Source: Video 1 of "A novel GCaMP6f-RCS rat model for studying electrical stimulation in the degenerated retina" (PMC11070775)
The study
The authors cross RCS rats, which inherit a retinal degeneration (MERTK mutation), with rats carrying the calcium indicator GCaMP6f under the Thy1 promoter. They characterise the retina at 4, 8 and 12 weeks and optically record retinal ganglion cells during electrical stimulation from beneath the isolated retina.

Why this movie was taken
The file has no caption and is not cited in the text; it most likely belongs to the ex vivo calcium imaging. There, the retina lies photoreceptor side down on an electrode array (30 µm electrodes; 0.1-1 ms cathodic pulses, 10-120 µA, 0.2 Hz) and is imaged from above with a camera at 10 frames per second. Single panel: grey is probably GCaMP6f fluorescence; green is probably a computed overlay of fluorescence change, but this is not stated. Strain (GCaMP6f-RCS or Long Evans control), age, whether and when pulses were given, playback rate and scale are unknown.

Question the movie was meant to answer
Does the calcium signal in the imaged retina change during the recording, and if so where, when and for how long?

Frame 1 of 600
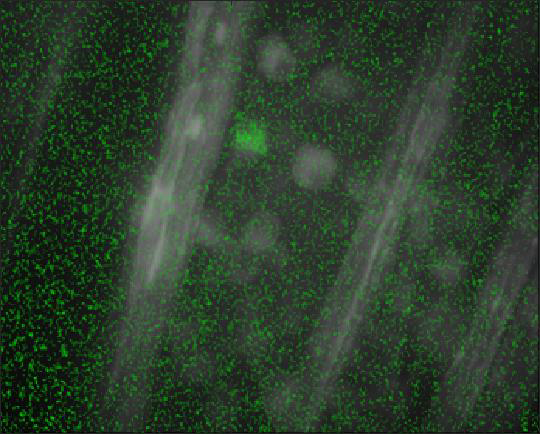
This looks like the inner surface of an isolated retina, where ganglion cell bodies lie between bundles of their own axons running toward the optic nerve. In the RCS rat, loss of MERTK stops the pigment epithelium from clearing shed outer segments and photoreceptors die, but many ganglion cells survive and remain targets for a prosthesis. The Thy1 promoter drives GCaMP6f mainly in these cells. When they spike, voltage-gated channels admit calcium, the indicator brightens, and it dims over hundreds of milliseconds as calcium is cleared, so it reports bursts better than single spikes. Pulses from beneath could excite ganglion cells directly, including through passing axons, or through surviving bipolar cells.

At this moment, one soma-sized patch beside the thickest axon bundle carries a concentrated overlay signal, while the several rounded somata nearby show only resting fluorescence. If the overlay marks fluorescence change, that cell probably has raised calcium, from spontaneous firing or a pulse; one frame cannot separate these, or exclude a fixed marker, since the patch is rather square-edged. The bundles show baseline indicator with no coherent signal along them. The scattered specks, densest where tissue is dimmest, are probably noise rather than activity.

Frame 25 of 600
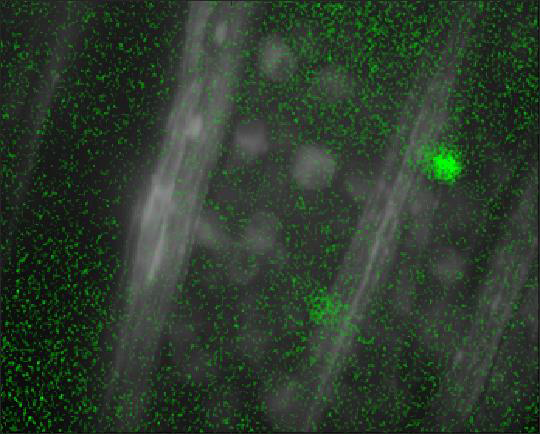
Individual ganglion cells appear to be raising and clearing calcium at different times, and a first labelled stimulus does not bring them together. The cell beside the thickest bundle loses its signal by about frame 7, brightens weakly again from 15, then returns to rest as a dim soma, which rules out the fixed marker I considered earlier. A patch at the far bundle flares briefly near frame 8. Another cell, beside the neighbouring bundle, begins to brighten by about 14 and climbs to the strongest signal so far. Its soma was barely visible at rest, probably because its resting calcium or indicator level is low. A fainter patch then appears across that bundle, perhaps another cell or one out of focus.

"Stimulus" shows for one frame at 18, but the weak second rise and the strong cell's climb both start before it. No shared rise follows in the next few frames, so a pulse, if delivered, was too weak to recruit this field, although it could have added to the strong cell's steep rise after 20. That climb lasts about 0.8 s or more at 10 frames per second. A single GCaMP6f spike response rises faster, so calcium is probably summing over a train of spikes. The staggered onsets favour spontaneous or network-driven firing. The large round soma and other neighbours stay quiet.

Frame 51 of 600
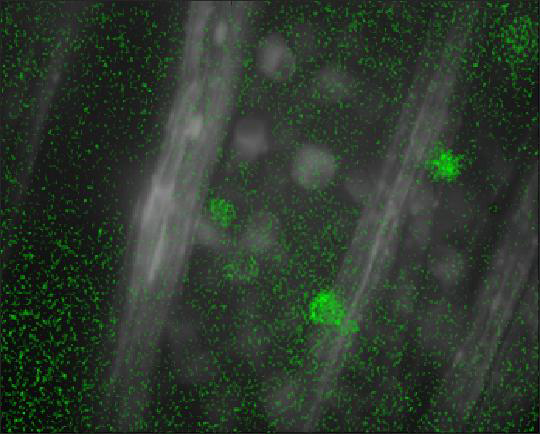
Several ganglion cells are now active at once, each with its own time course. The strong cell holds high calcium with small dips and a renewed peak before dimming, which suggests repeated spiking keeps refilling calcium and then slackens. If these are camera frames, its signal lasts over 2 s, longer than GCaMP6f's own decay would explain. The faint patch across the bundle proves to be a cell: it climbs slowly and is now the most prominent, with a small signal extending toward the axons, perhaps a proximal process or a neighbour.

A small cell beside the thickest bundle also rises and stays moderately raised, while the blurred one near the far bundle flares for a second time and clears within about 1 s. Weak signals now appear in two further places.

No stimulus label appears in this stretch. The small cell and the blurred one rise about 1 s or more after the label at 18, and at different times, so direct excitation by that pulse cannot explain them. Spontaneous firing fits better, though network-driven responses remain possible. The large round soma stays quiet.

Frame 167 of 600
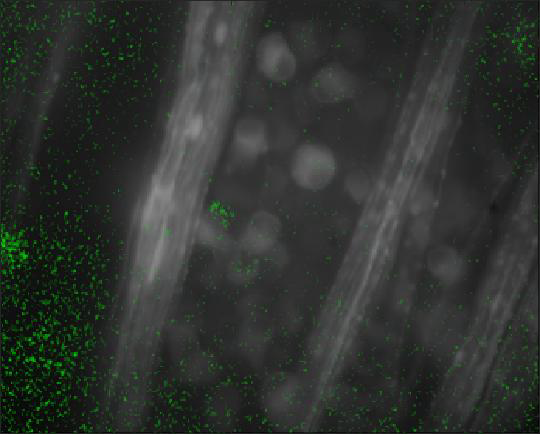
A few ganglion cells keep loading and clearing calcium on their own schedules, untouched by two more labelled stimuli. The small cell beside the thickest bundle holds the strongest signal from about frame 62 to 117, apart from a dip in the 90s, falls nearly to rest by about 138, rebuilds to a lower peak near 154, and is now faint. The cell just below it has small peaks near 129, 148 and 161, the last partly ring-shaped, as expected if the indicator is excluded from the nucleus. These repeated rises probably reflect intermittent bursts. The cell with the signal extending toward the axons declines unevenly to rest, and the strong cell across that bundle is quiet after about 90. A patch beyond the thickest bundle stays weakly raised from about 75.

"Stimulus" labels at 68 and 118 follow the one at 18 at 50-frame spacing. That is 5 s at 10 frames per second, matching 0.2 Hz, so these are probably camera frames. Neither label is followed by a common rise that stands out from the cells' ordinary fluctuations; at 118 the small cell is already falling. In two companion recordings the label at 18 does precede a group response, so the labels probably mark real pulses that stay below threshold here. The activity so far therefore looks spontaneous or network-driven. Background specks also thin out, so the overlay's sensitivity may be drifting.

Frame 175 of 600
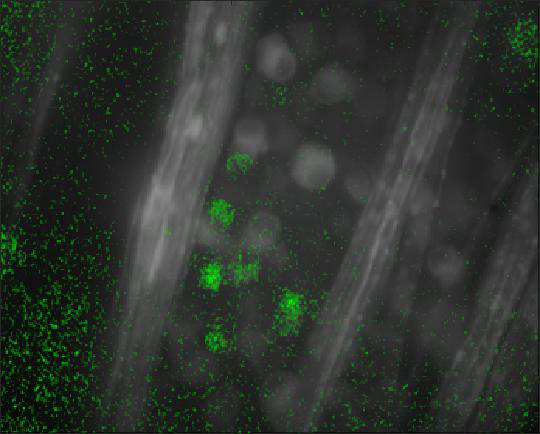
The fourth labelled stimulus is the first to drive a local group of ganglion cells together, unlike the staggered activity before it. "Stimulus" appears at frame 168, the shared rise is clear at 169, and by 170 at least seven somata between the two main bundles carry high calcium, several saturating the overlay. A brief burst of spikes probably opened voltage-gated calcium channels in all of them at once. Most dim steeply by 174 and are weak by 175, about 0.5 s after the peak, which fits GCaMP6f decay after a short burst.

A diffuse signal fills the space between these cells and fades before the brightest somata, perhaps from deeper dendrites or scattered light. The large round soma responds weakly at most, so neighbours differ in excitability, input or indicator response. The compact cluster, without a coherent signal along the bundles, favours local activation over recruitment through passing axons, but this frame rate cannot separate direct from bipolar-driven spiking. Because the labels at 18, 68 and 118 evoked no such group response, the pulse has probably been made stronger or longer. The contrast also strengthens the spontaneous reading of earlier activity.

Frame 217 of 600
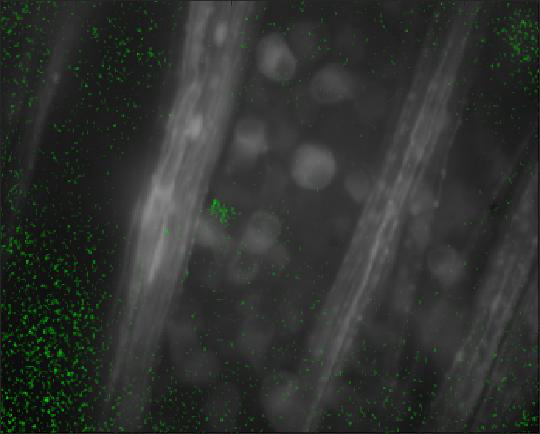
The stimulated ganglion cells clear their calcium, and independent firing continues in two of them. Most of the recruited group is near rest by frames 182-186, less than 2 s after the label, with faint remnants until about 190, so the pulse probably evoked a brief burst without lasting after-discharge.

The stronger new event is in a soma higher along the thickest bundle. It showed no clear activity before the stimulus at 168, responded strongly to it, and is silent at 200. At 201 it jumps within one frame, peaks at 202 and is at rest by 206, consistent with a short burst. The small intermittent cell just below it behaves differently: it never stays empty for long, rises moderately at 200-202, and fluctuates until now, as expected from slower, irregular firing. The two rises nearly coincide, so the cells may share an input, or light from the brighter one may spread.

The flare comes 3.3 s after the labelled stimulus, with no label nearby, so spontaneous or network-driven firing is more likely than a direct response. Both cells took part in the stimulated response, so stimulation apparently adds a transient to the intermittent cell's ongoing activity without silencing it for long.

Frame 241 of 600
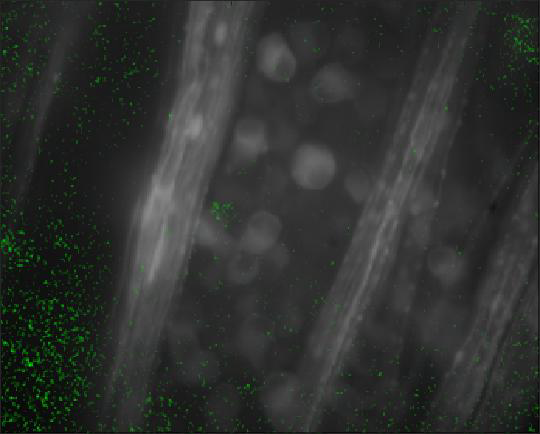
The same local group of ganglion cells is recruited again by the fifth labelled stimulus, the second to evoke a group response. "Stimulus" appears at frame 218, exactly 50 frames after the last, the rise shows at 219, and at 220 at least six somata between the two main bundles carry high calcium together, three of them strongly, with diffuse signal in the space among them. The same cells answering at the same delay makes chance synchrony unlikely. The response is smaller than at 168, covering about half as much tissue at its peak, so fewer spikes per cell or weaker synaptic drive are likely if the pulse setting is unchanged.

Calcium clears as before: the group is weak by 225 and nearly at rest by 229, so each pulse probably evokes a short burst, and the cells recover well before the next. The large round soma again barely responds, suggesting a stable difference in excitability, input or indicator response.

The intermittently active cell beside the thickest bundle joins in only moderately, almost empties by 229, then holds a weak signal from 233 to 241. Its low-level firing probably resumes after a brief lull, though whether the pulse caused that lull is unclear.

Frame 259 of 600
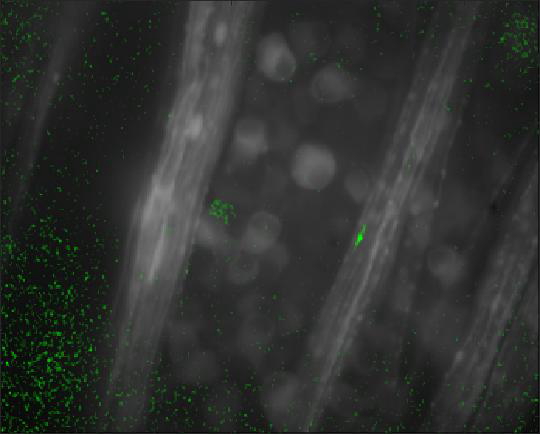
Between pulses, the ganglion cells are again firing independently, and a small, intense signal has appeared within or against an axon bundle. It arises abruptly as a spot on the inner edge of the second bundle at frame 243, where nothing stood out before, and lengthens along the axons in both directions by 259 without dimming. It is much smaller than a soma and stays in place for about 1.6 s at the camera rate. Spike-driven calcium should rise along a much longer stretch of axon, so this is more likely a local calcium rise, perhaps in an axonal swelling or in a fine process beside the bundle. A bright particle lodged there, or a slight shift of a bright fibre, is also possible. It begins 2.5 s after the label at 218, so a direct response is unlikely.

The small cell beside the thickest bundle brightens at 243-244, nearly empties by 247-250 and refills from 252, which fits intermittent bursts. A nearby dark-centred cell rises weakly at 253-256 and clears by 259. The rest of the stimulated group stays quiet, which supports its dependence on the pulse.

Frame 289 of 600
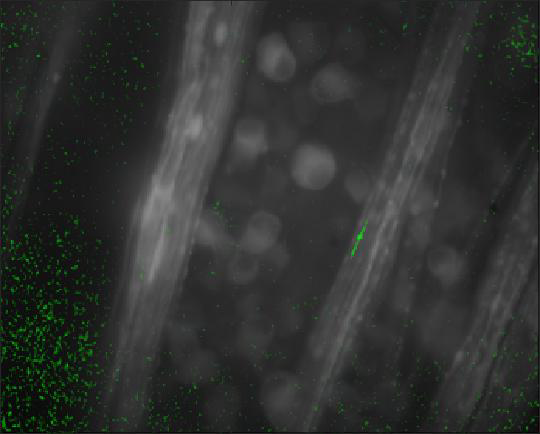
The sixth labelled stimulus recruits the same ganglion cell group a third time, but less strongly. "Stimulus" appears at frame 268, the rise shows at 269 and peaks at 270, when two somata beside the thickest bundle carry strong signals and several others moderate ones. One member of the group, lowest along that bundle, hardly responds now, and the large round soma shows only a faint rise. The tissue covered at the peak has fallen over the three responses to about half and then under a third of the first. Repeated pulses may be depressing synaptic input or excitability, although in isolated mouse retina such desensitisation was clear at 20 Hz and not obvious at 2 Hz [PMC9407683], far faster than here. A changed pulse or drifting overlay sensitivity could also contribute.

Most cells are weak by 274 and near rest by 279. The intermittent cell beside the thickest bundle clears more slowly and is almost silent by 289, perhaps because its own firing has paused.

The axon-bundle signal stays intense through the pulse, lengthens further along the axons, and has now lasted about 4.6 s. Such persistence, without an obvious pulse response, argues against brief spike-driven calcium. Sustained calcium in a damaged or swollen axon segment could explain it, as could lodged material or a slight tissue shift.

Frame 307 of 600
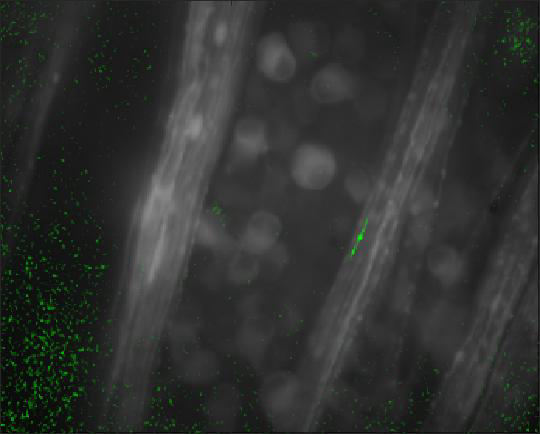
The ganglion cell network is in its quiet phase between pulses, and the group recruited at frame 269 stays at rest. If the pulses keep their 50-frame spacing, the next is due near frame 318, so this silence again suggests that each evoked burst ends early and leaves no lasting after-discharge.

The small cell beside the thickest bundle is the exception. It keeps a weak, uneven calcium signal from 292, faint at 301, slightly stronger at 304 and fading now, so its near-silence at 289 was only brief. It never approaches its earlier flares, which probably means sparse spikes rather than bursts. The dark-centred cell below shows at most a faint ring at 292.

The axon-bundle signal holds its length, place and strength, now for over 6 s at the camera rate. Spiking axons should fluctuate, so this steadiness further favours sustained calcium in an injured segment, lodged material or a slight displacement of a bright axon.

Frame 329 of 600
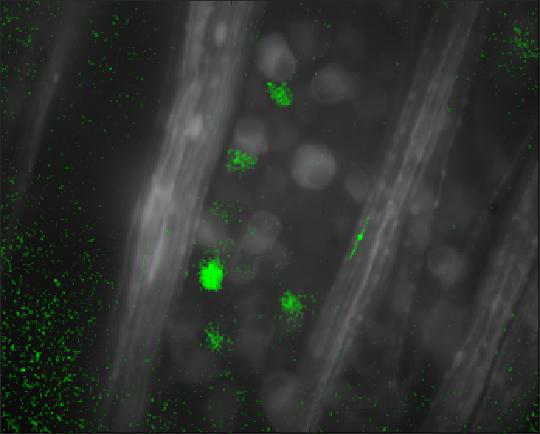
The seventh labelled stimulus, at frame 318, drives ganglion cells far more strongly than any before. One frame later, at 319, calcium signal covers about two thirds of the field, against less than a tenth after the previous pulse. Nearly everything between the two main bundles saturates, including the large round soma, and weaker signal reaches beyond both bundles. It shrinks to individual somata by about 323, so much of it may be dendrites of many cells, which clear calcium quickly, together with scattered light. Signal over the thickest bundle could include axons, but scattered light is not excluded. One bright resting soma stays largely unmarked.

Earlier responses were weak 6-7 frames after the pulse; here several cells are still high at 325-326, and the one farther along the thickest bundle remains strong at 329. More spikes per cell, so more calcium to clear, would explain the longer signal, and recruitment of more cells the wider one. The jump reverses the decline over the three previous responses, so a stronger or longer pulse is the simplest cause, although network facilitation is possible.

The axon-bundle signal is partly masked by the field-wide rise, then returns to about its former level.

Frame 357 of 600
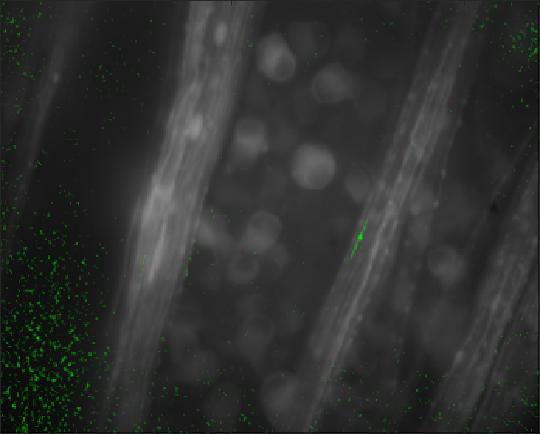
The ganglion cells are clearing the larger calcium load left by the stimulus at 318, each at its own rate. Most of the group is weak by frame 334 and near rest by 338-343, but the cell farther along the thickest bundle fades smoothly through 343 and leaves only traces at 352. Its response therefore lasts over 3 s at the camera rate, against about 1 to 2 s for this group after the three weaker responses. That exceeds GCaMP6f's own decay, so calcium pumps, exchangers and stores may be slow to clear a heavy load, or spiking may taper off. The absence of renewed peaks argues against separate bursts.

The intermittent cell beside the thickest bundle shows only a faint flicker near 346-348, with none of its earlier flares. The stronger response may have left it less excitable, though its firing had already thinned beforehand. The axon-bundle signal persists, now for over 11 s, while every nearby soma returns to rest, so it is not tracking their activity.

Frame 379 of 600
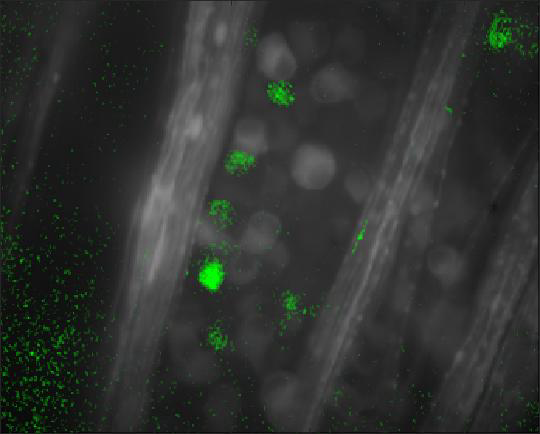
The eighth labelled stimulus, at frame 368 and again exactly 50 frames after the last, drives the same field-wide ganglion cell response as the seventh. At 369 and 370 calcium signal again covers about two thirds of the field and saturates most of the tissue between the main bundles. By 372 it has shrunk toward somata; the large round soma and its neighbours are only moderately raised and empty by 375. The strongly driven cells clear more slowly, and the one farther along the thickest bundle is again still intense at 379. This matching sequence fits a stronger or longer pulse setting better than progressive facilitation, although saturation hides any growth in peak calcium. The persistent cell probably fires more spikes or clears calcium more slowly than its neighbours.

The intermittent cell had a weak rise by 364-366, before the label, so its spontaneous firing was not abolished by the previous pulse. A soma-sized patch beyond the second bundle jumps up at 376, peaks at 377, 0.9 s after the label, and is already fading now. It may be a separate spontaneous burst or a network-delayed response. The axon-bundle signal is thicker at 372, possibly from added scattered light, then returns to its earlier level.

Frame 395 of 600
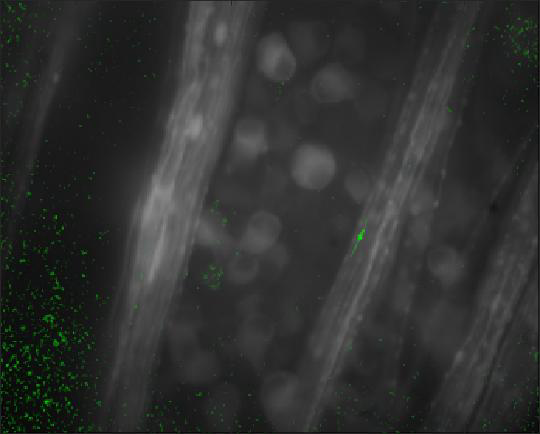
The ganglion cells clear the calcium load from the stimulus at 368 at cell-specific rates that resemble those after 318. Two other members of the driven group beside the thickest bundle are at or near rest by about frames 387-390, while the cell farther along it declines smoothly, is ring-shaped at 392 and leaves only a trace at 395, about 2.7 s after the label. A repeat of this slow decay suggests a stable property of that cell, such as longer firing or slower calcium extrusion.

A small cell beside the same bundle, the intermittent one, behaves differently: it nearly empties by 384, refills modestly at 387-390 and fades again. That second rise needs new calcium entry, so it probably fired a few more spikes, resuming spontaneous activity or responding late through the network.

The patch beyond the second bundle is mostly gone by 382, consistent with one brief burst. The axon-bundle signal persists, now for about 15 s.

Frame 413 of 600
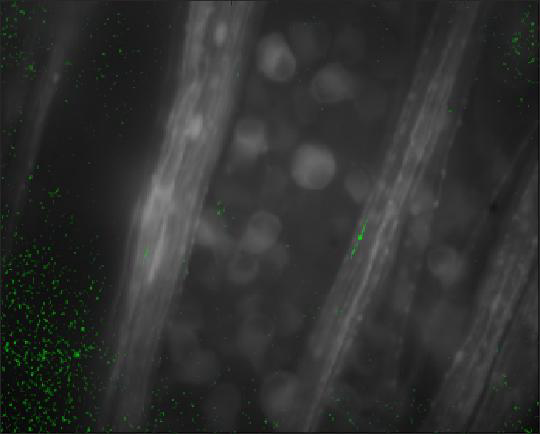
The ganglion cell network has settled into its quiet interval before the next pulse, expected near frame 418, and only one cell shows a clear new calcium rise. The small intermittent cell beside the thickest bundle brightens weakly at about frames 398-401, falls to rest by 404 and then shows no more than faint flickers. The rise comes about 3 s after the label at 368 and clears within about 0.3 s at the camera rate, so it probably reflects one or a few spikes, with too little calcium entry to strain clearance. Spontaneous firing therefore seems to continue between the stronger pulses, but sparsely.

The slow-clearing cell farther along the bundle keeps a faint trace through 398-401 and is at rest by about 404, over 3 s after the label, much as after the previous strong pulse.

The axon-bundle signal persists at about 17 s, still unrelated to somatic activity.

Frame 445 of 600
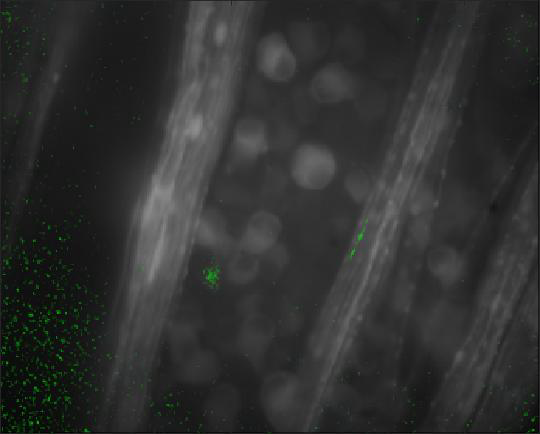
The ninth labelled stimulus drives the same ganglion cells, and the calcium rise is caught near its start. In frame 418, where the label appears exactly on schedule, several somata beside the thickest bundle are only faintly raised together. If the label marks the pulse accurately, spiking begins within about 0.1 s, fast enough for direct excitation but not excluding rapid bipolar input. At 419 calcium signal covers more than half the field and saturates most tissue between the main bundles, including the intermittent cell.

By 424 four somata still carry strong, mostly saturated signals, whereas the intermittent cell is already weak and shows no later flare. The larger response mode has held for three pulses, again favouring a changed stimulus setting. The field-wide part clears faster than after the two previous labels, perhaps because synaptic input or excitability has begun to depress. Most cells are weak by 429, whereas the slow-clearing cell declines smoothly through 434 and 440 to a small remnant at 445, 2.7 s after the label. This third repeat strengthens a cell-specific difference in firing duration or calcium clearance.

The axon-bundle signal persists at about 20 s but is weaker than at first.

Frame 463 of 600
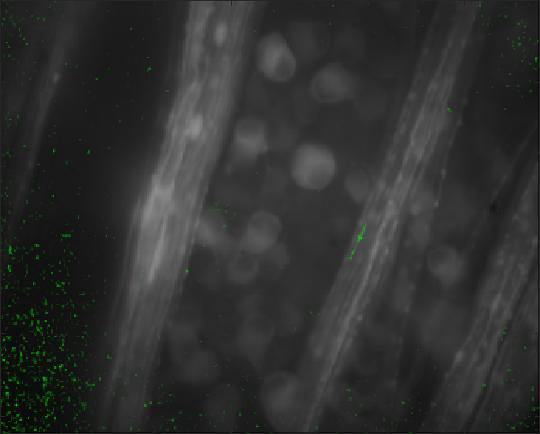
The ganglion cells have finished clearing the calcium from the stimulus at 418 and are at rest before the next one, expected near frame 468. The slow-clearing cell fades without a renewed peak, faint at 448, barely traceable at 451 and gone by 454, so its response lasts about 3.3 to 3.6 s at the camera rate. That closely matches its recovery after the two previous pulses: clearance is slow but complete, with no sign of calcium building up from pulse to pulse.

No cell flares spontaneously here. The intermittent cell shows at most a few flecks from 454, too close to noise to count as firing. Its spontaneous activity has thinned since the start, perhaps through slow adaptation to repeated stimulation, declining synaptic drive or chance. Some of the thinning may lie in the display, because background specks have also fallen steadily, so weak events may now go unseen. Outright loss of indicator response is less likely, since pulses still evoke strong signals.

The axon-bundle signal persists at about 22 s, weaker than at first.

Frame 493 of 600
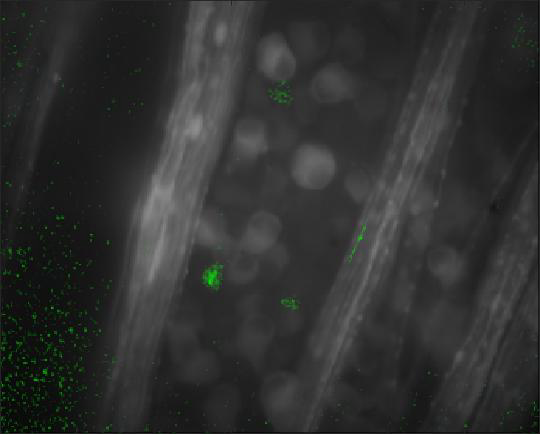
The tenth labelled stimulus recruits ganglion cells over a wider area than any before. Several somata are already raised within the labelled frame, 468, so spiking begins within about 0.1 s. At 469 calcium signal covers almost nine tenths of the field, up from about two thirds after the previous three labels, and saturates nearly three times as much of it. By 473 it has shrunk to about ten somata, including cells at the far end of the field and beyond the second bundle. The labels so far fall into sets of three: none effective, three small responses, three larger ones, and now a further step. A stronger or longer pulse is the likely cause, bringing more distant cells to threshold and evoking more spikes from each.

Clearance lengthens too. Several cells stay high at 478, and traces remain in two cells at 493, 2.5 s after the label. The slowest, beside the thickest bundle, is still moderate.

The large round soma now saturates briefly but is low again by 473, so it does respond, with faster clearance than its neighbours. A bright resting soma beside the thickest bundle is only partly marked, perhaps because high baseline masks a relative change. Signal also covers the thickest bundle, where axonal calcium and scattered light cannot be separated. The narrow axon-bundle signal is still present after about 25 s.

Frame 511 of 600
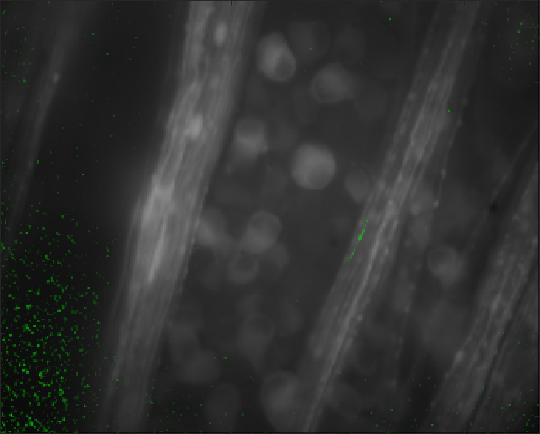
The ganglion cells finish clearing the calcium from the stimulus at 468 and fall silent before the next pulse, expected near frame 518. The two weaker cells lose their last signal by about frames 499-502. The slowest cell, beside the thickest bundle, fades smoothly through 499, leaves a few flecks at 502 and is at rest by 505, about 3.7 s after the label at the camera rate.

That is close to the 3.3-3.6 s seen after the previous stimulus, even though this one recruited more cells. Its extra calcium load was probably modest. Near-exponential clearance would also add little time for a higher peak, which saturation would hide. The steady decline without renewed peaks again argues against late bursts.

No soma flares spontaneously, including the formerly intermittent cell, so ongoing firing remains sparse or below detection. The axon-bundle signal persists, now for about 27 s but shorter and fainter, with every soma at rest.

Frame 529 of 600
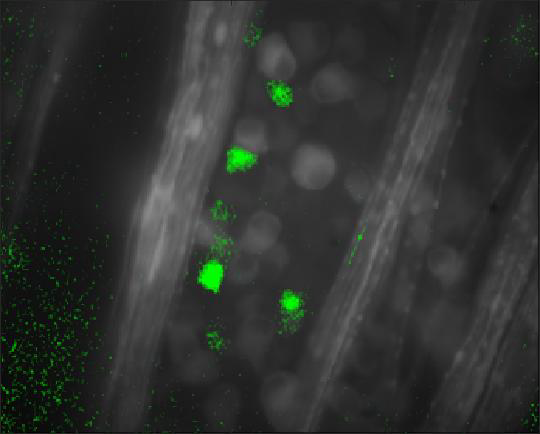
The eleventh labelled stimulus, at frame 518, raises calcium almost throughout the ganglion cell layer between the two main bundles and beyond both. Several somata have begun to rise within the labelled frame, so the first spikes come within about 0.1 s, and at 519 signal covers nearly nine tenths of the field, much as one frame after the label at 468. The stronger stimulus setting has therefore probably held.

The field-wide signal mostly clears by 523, when roughly eight to ten somata stay bright. Dense out-of-focus dendrites may contribute, since thin processes clear calcium quickly, along with scattered light. Its slightly faster clearance than after 468 may reflect mild depression. Its limited extent argues against a uniform illumination artefact. The second bundle and part of one bright resting soma stay unmarked, perhaps because high baseline masks a relative change. The large round soma saturates at 519, is weak by 523 and at rest by 526.

By 529 four somata remain clearly raised, strongest beside the thickest bundle, again showing cell-specific clearance. The narrow axon-bundle signal persists, now over 28 s.

